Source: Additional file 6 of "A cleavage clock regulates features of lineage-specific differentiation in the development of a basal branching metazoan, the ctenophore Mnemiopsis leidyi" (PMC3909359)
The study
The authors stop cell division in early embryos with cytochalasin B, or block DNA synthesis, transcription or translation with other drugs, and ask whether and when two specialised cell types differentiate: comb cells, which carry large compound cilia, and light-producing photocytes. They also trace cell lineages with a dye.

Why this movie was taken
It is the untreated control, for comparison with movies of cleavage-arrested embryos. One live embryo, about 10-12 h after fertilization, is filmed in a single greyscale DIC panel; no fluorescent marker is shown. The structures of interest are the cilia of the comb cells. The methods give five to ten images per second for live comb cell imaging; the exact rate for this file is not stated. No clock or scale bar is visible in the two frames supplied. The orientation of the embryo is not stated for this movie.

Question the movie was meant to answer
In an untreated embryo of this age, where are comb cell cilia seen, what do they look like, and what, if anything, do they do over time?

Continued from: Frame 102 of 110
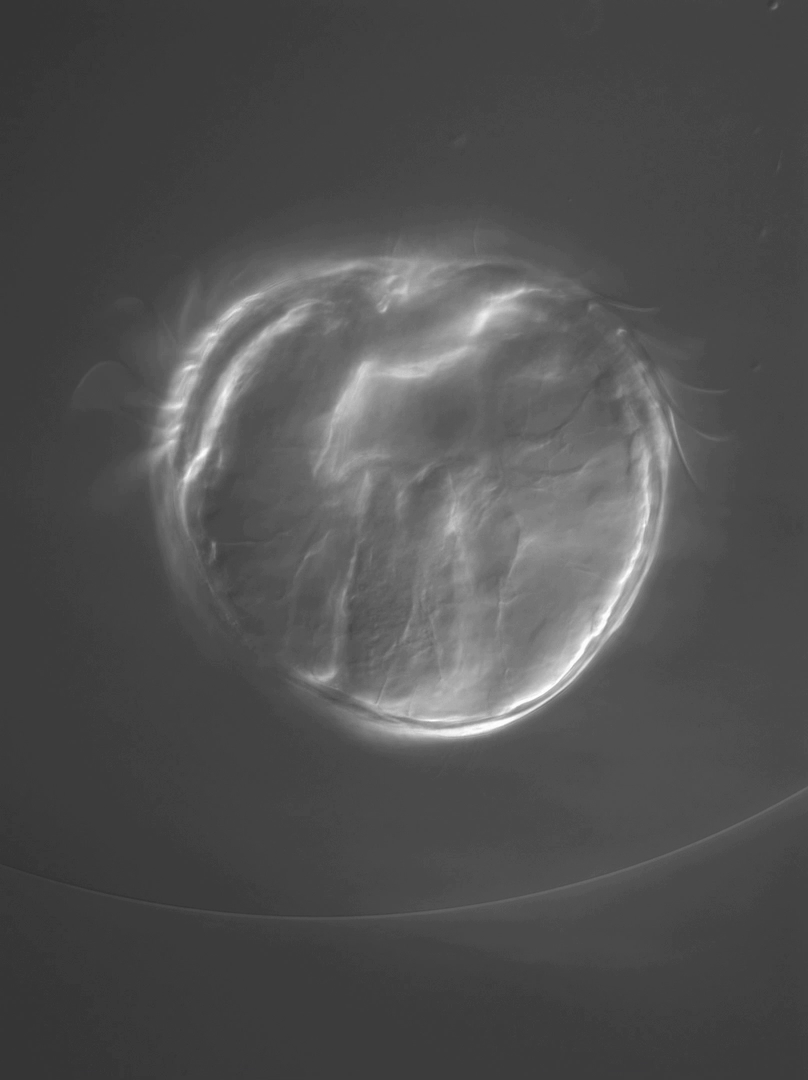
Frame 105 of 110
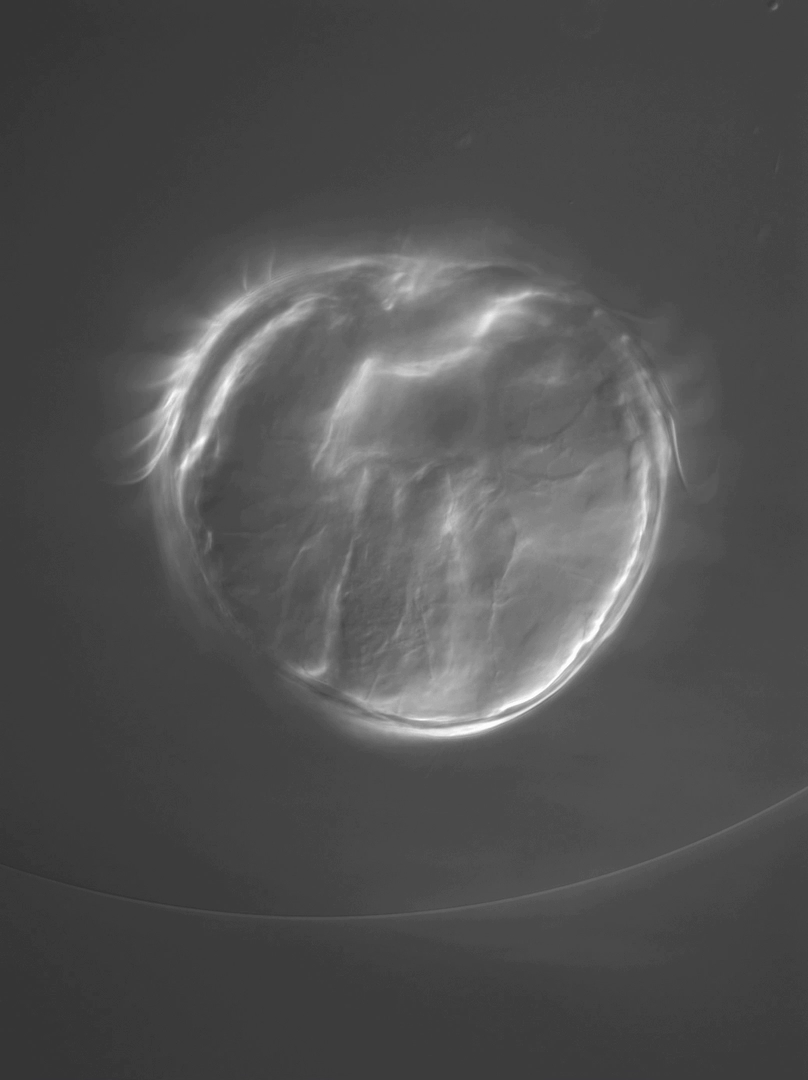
The denser comb-cell group goes through recovery, another partial swing and recovery again, while the sparser group ends its pause and resumes beating. On the denser flank, the fans first give way to low, sharp bundles with one far bundle still thrown out. Most then blur again with hooked bases, and finally they regain sharp curves pointing away from the presumed aboral pole. The far bundle is therefore out of phase with its neighbours, as it has been repeatedly.

The sparser group stays curved at first. Its sharp bundles then begin to fade, and those nearer the pole are lost in faint fans while the farthest lies low. Its rest therefore lasted only a few frames, probably until local excitation returned.

The body turns about two degrees, carrying the denser flank toward the pole. Most of this turn comes in the first interval, when the denser group recovers while the sparser group is still at rest. Recovery strokes on one flank can therefore probably turn the embryo without help from the other, although passive recoil remains possible.

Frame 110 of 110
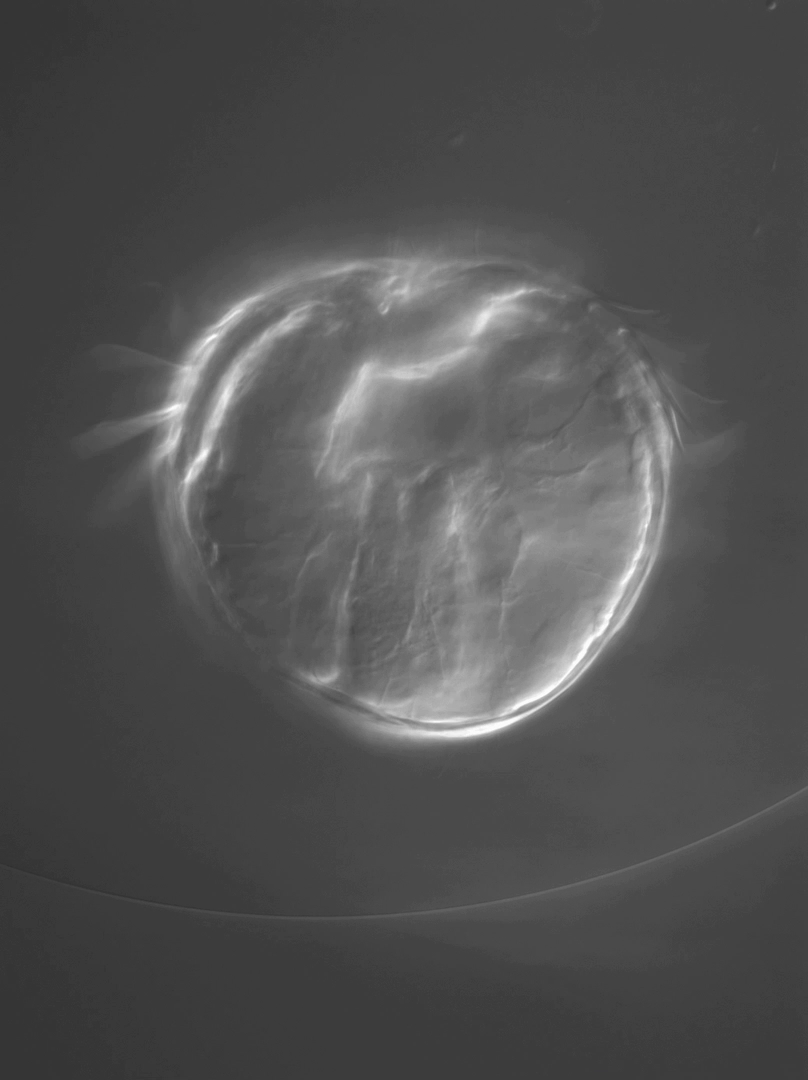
The denser comb-cell group is still running beat cycles when the movie ends, so its sustained activity does not lapse within the recording. Its curved bundles blur in a swing. Those nearer the presumed aboral pole then drop low with hooked bases, while a far bundle stays sharply hooked over two successive frames, straightens outward, and finally sweeps as a broad fan. The persistent hook probably marks a slower recovery phase, although a whole beat could hide between frames.

The sparser group's farthest bundle stands out once, then its bundles return to smooth curves for about two frames before moving again, so pauses there remain brief and independently timed.

The embryo rocks by about two degrees at a time and ends about two and a half degrees farther round, with the denser flank away from the pole. It now lies nearly ten degrees from its opposite extreme, which it reached when the sparser group was stroking and the denser group often rested. By this age, then, the untreated embryo's comb cells have working compound cilia in restricted groups that beat intermittently and with separate timing, and their shifting balance probably turns the body slowly back and forth without swimming here.

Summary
Comb cells bundle many motile cilia into compound cilia that dynein-driven microtubule sliding bends as units. This untreated embryo already has two working groups, on opposite flanks, when filming starts. The movie lasts roughly 11-22 s if the stated 5-10 images per second applies.

Bundles rest in curves pointing away from the presumed aboral pole, swing out as blurred fans and settle again. The flanks sometimes start together (frames 30, 41) or share a rest (frame 40), but otherwise keep separate timing. The sparser group mostly rests until about frame 29, strokes with few clear pauses until about frame 76, then alternates between rest and beating. The denser group is caught near rest in about half the frames up to frame 57, but in only about one in nine afterward, and never clearly after frame 83.

The body rocks by one to three degrees throughout, on top of a slower turn. The denser flank moves nearly eight degrees toward the presumed aboral pole between frames 28 and 56, while the sparser group strokes and the denser often rests. It then moves nearly ten degrees back by frame 110, as the denser group's beating becomes sustained. What starts and stops each group is not shown; calcium entry, which in later ctenophores controls ciliary reversal, is only a guess here.

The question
The movie answers this mostly. Comb cell cilia appear in two restricted groups on opposite flanks, toward the presumed aboral pole and absent from the presumed oral end in this focal plane (frame 1). They are long, thick, tapering bundles, curved and sharp at rest (frame 40) and fanned, hooked or S-shaped when active (frames 58, 81, 110). They beat intermittently, each bundle as a unit, the denser group becoming more sustained; no growth or loss of cilia is evident. The beating probably rocks and slowly turns the body, without swimming. One optical plane cannot give the full number of groups. Comb plates of adult lobate ctenophores can beat at up to about 34 Hz (PMC10697607), so at this frame rate beat frequency, stroke direction and wave travel stay unresolved. Polarity is inferred from the resting posture and from pharynx-like walls running in from the presumed oral end, as in normal embryos of this age.

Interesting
1. The flanks keep separate timing, with one resting while the other beats (frames 35, 52-54, 102). I am confident of the separate timing, not of the cause. Adult *Bolinopsis* also drives its body quadrants at separate frequencies (PMC10697607), so independence does not show that apical control is missing. Calcium imaging of both flanks, with the presumed apical region ablated in some embryos, would test this.

2. Neighbouring bundles within a group are often at different phases (frames 38, 58, 110), as metachronal plates would be. However, far bundles do not consistently follow those nearer the pole from one frame to the next, so an aboral-to-oral wave is neither shown nor excluded. Filming at several hundred frames per second would establish direction and speed; raising viscosity or immobilising one bundle would test mechanical coupling.

3. The body turns according to which flank beats. When only the sparser group is active, the denser flank moves toward the pole by about 0.5 degree per frame on average; when only the denser group is active, it moves away by about 0.4. This is what aborally directed power strokes on each flank would produce, so thrust balance is the likely cause, though recoil adds to single steps. Stopping one group locally while tracking body angle would test it.

